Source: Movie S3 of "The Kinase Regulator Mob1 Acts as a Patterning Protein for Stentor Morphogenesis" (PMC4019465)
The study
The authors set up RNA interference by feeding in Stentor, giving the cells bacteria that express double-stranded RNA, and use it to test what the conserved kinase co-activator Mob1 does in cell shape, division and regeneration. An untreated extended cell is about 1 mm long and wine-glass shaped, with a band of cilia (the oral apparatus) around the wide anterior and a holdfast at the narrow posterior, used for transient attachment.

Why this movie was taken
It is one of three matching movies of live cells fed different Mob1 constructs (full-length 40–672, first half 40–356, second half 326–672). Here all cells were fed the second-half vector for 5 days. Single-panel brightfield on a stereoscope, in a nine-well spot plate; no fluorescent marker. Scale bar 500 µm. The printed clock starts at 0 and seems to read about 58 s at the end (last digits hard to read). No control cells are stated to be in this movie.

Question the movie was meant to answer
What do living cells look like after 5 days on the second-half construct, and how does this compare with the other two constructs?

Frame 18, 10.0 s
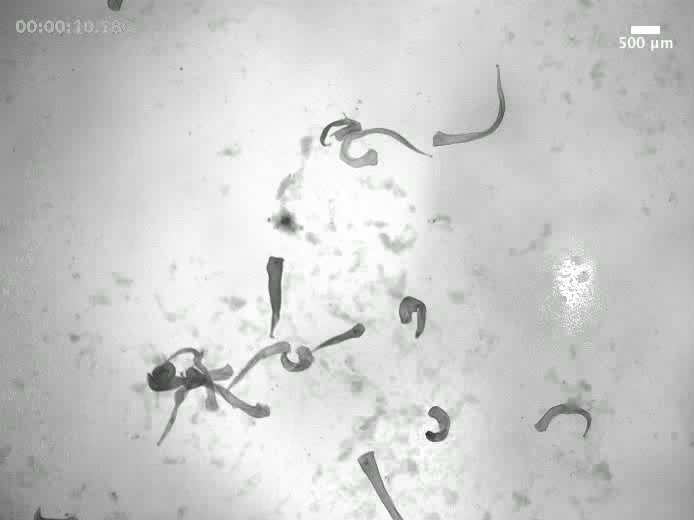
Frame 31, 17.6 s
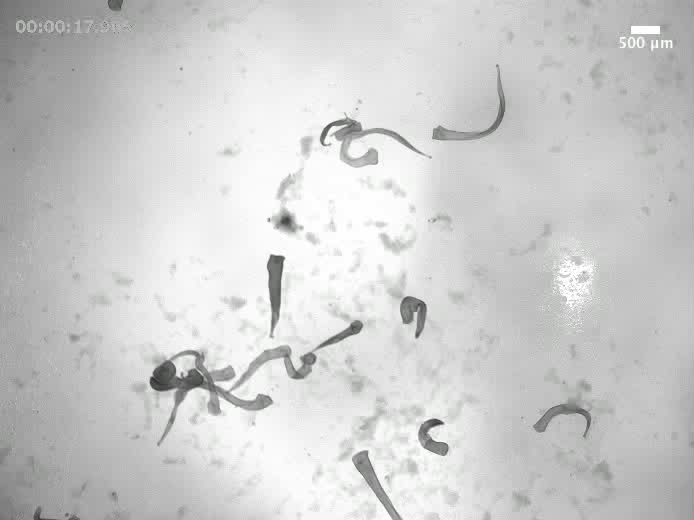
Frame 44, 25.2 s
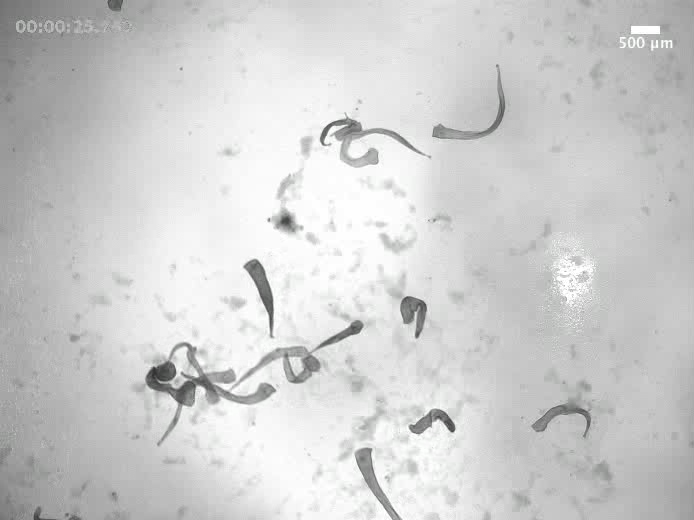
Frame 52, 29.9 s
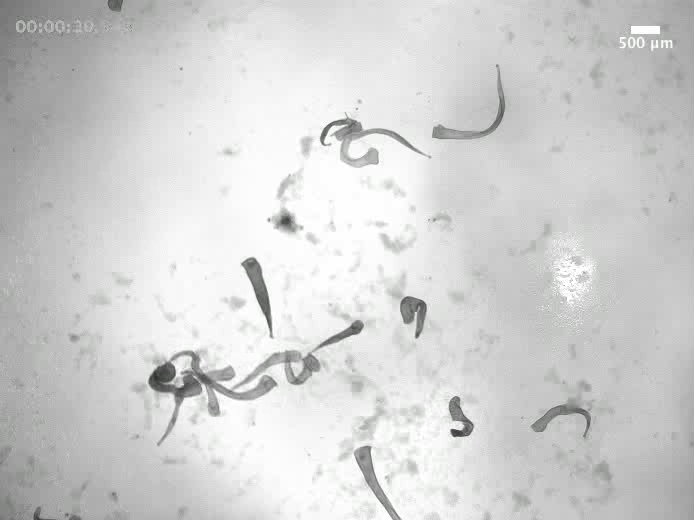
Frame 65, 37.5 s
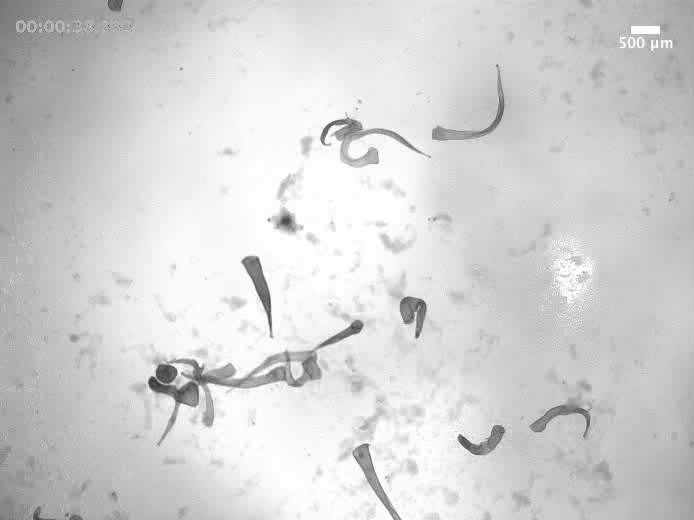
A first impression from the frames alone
Its dark end always travels clockwise and its bend never reverses sign, which argues against free rolling. Seen: from about 10 s the darker end goes round clockwise (lower left at 10 s, left at 12.9 s, top at 14.6 s, right at 19-25 s, bottom at 28 s, left at 33-38 s, top at 48 s, right at 55 s, lower right at 58 s). That is well over one and a half turns, with a pause at about 34-44 s. Traced from darker to paler end, the main curve runs anticlockwise in all the clear C and crescent views. The bend's side therefore seems fixed, and the darker end leads along the cell's own arc. A bent cell rolling about its long axis should show its mirror image at times. This weakens the rolling explanation offered repeatedly in the notes. Inference: the bend may be tied to one cortical meridian, such as the ventral or oral side, and the S forms may come from flexing at the paler end. The cell could also be held flat by the floor of the well. Normal Stentor can also swim in circles, so the constant bend side is the unusual part, not the circling.

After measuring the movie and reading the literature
A bent Stentor circles without flipping its bend
One curved Mob1-depleted Stentor made almost two net clockwise turns in 58 seconds, backing up at times, and its overall bend never flipped to the mirror image, so it seems to turn as a bent swimmer and not by rolling right over.

The finding concerns one free, bent Stentor fed the second-half Mob1 construct. Some tests it needs cannot be run: there is no side view, no marker of the oral side, and no control movie. Why the bend stays on one side is therefore untested.

What is seen is clear. The midline was traced in all 100 frames with no swapped ends. The whole-cell bend keeps one sign in 100 of 100 frames, and the cell makes about 1.86 net clockwise turns. Two parts of the original statement fail. Rotation is not always clockwise: 27 of 99 steps go the other way, with swings of 16 and 30 degrees between frames 58 and 69. And the pale half does reverse its curve in 15 frames.

The constant bend and the circling are not separate facts. Clockwise steps are dark-end-first in 56 of 59 cases, and anticlockwise steps pale-end-first in 23 of 27. The link holds for the centroid (r = -0.68; null no lower than -0.29). My first value, -0.83, was partly geometric. A bent cell going back and forth along its arc, with much slip, explains the turning. This is firm only in this cell. In Movie S2, cell A shows a weak link that vanishes into the null after frame 18, and it travels slightly pale-end-first overall. Cell D, bent the other way, shows the opposite sign as predicted, but within the null.

A rigid C that rolled half a turn would show its mirror image; none is seen, so repeated full rolling is unlikely in this minute. Rocking is not excluded. A jagged mid-body lip is on the concave side in clear profiles, which would fit a bend tied to one side, but that was judged by eye, my automatic test did not confirm it, and a notch is convex at frames 19-25. The floor may also simply hold the cell flat.

The bend side is not general. Of two S2 cells traced, one keeps its sign and one reverses it; the latter also shows that the method detects reversals. S1 has no comparable cell.

The paper already reports elongated, curved, twisted cells (Fig 5D), and Fig 7B has curved fragments with a mid-side mouth. I found nothing there on how such cells swim. Untreated elongated Stentor also circle and sometimes back up (PMC9663998). What is left as new is a careful record of one cell. I rate it real, partly overstated, and of modest interest.

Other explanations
(1) Bend tied to one cortical meridian (oral/ventral side): about 0.3, can co-exist. For: lip on the concave side whenever in clear profile (by eye). Against: the detector did not confirm it; convex notch at 19-25; S2 cell D reverses sign; no marker.
(2) Cell simply held flat by the floor, bend side then kept by chance: about 0.35, can co-exist. For: stays in focus and in plane. Against: nothing direct; untestable from above.
(3) Mid-body band is a misplaced/regenerating mouth, or an unfinished division: about 0.4 for one or the other; a matter of identity, not of the circling. For: S2 cell A has a clear cross-band with a kink; Fig 7B shows curved Mob1(RNAi) posterior fragments with an arrowed mid-side mouth; Fig S8 shows attached daughters. Against: division is rare, <5 % of cells over 5 d; the strongest constant bend is in the dark half, not at the band.
(4) Free rolling about the long axis: about 0.08. Against: 0/100 mirror frames. For partial rocking: the band line comes and goes.
(5) End swap or frame artefact: about 0.02.

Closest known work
Nearest opened: PMC9663998 (by keyword): untreated Stentor change from straight swimming to rotating on a 1.4 mm path as they elongate, and sometimes swim backward. Same: elongated cell circles and reverses. Differs: no bend-sign trace and no Mob1 loss in the passages read.
PMC4019465 (source, opened): same bent, twisted cells; no motion analysis.
PMC8511388 (opened by keyword): reviews Mob1 RNAi patterning; nothing on swimming of bent cells in the passages read.
PMC7017328 (opened by keyword): Stentor ciliary flow; nothing on bend side.
Not opened (abstracts): PMC8479359 (L-shaped microswimmers), PMC8531007 (helical Tetrahymena).
Left as new: only the frame-by-frame record that one bent Mob1(RNAi) cell keeps its bend sign (100/100) and that its turning sense follows its travel direction.

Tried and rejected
First two segmentations failed from a wrong start position. 'Always clockwise' rejected (27 of 99 steps anticlockwise). Mid-arc r = -0.83 replaced by the centroid test, r = -0.68. Automatic fringe-side test failed to decide; visual only. Repeat of the rotation-travel link in S2: cell A weak and not above null from frame 18, cell D predicted sign but within null. A shared Mob1 bend side: rejected, cell D reverses. End swaps: none. Searches for curved or circling Stentor and ciliate mutants: no direct match.

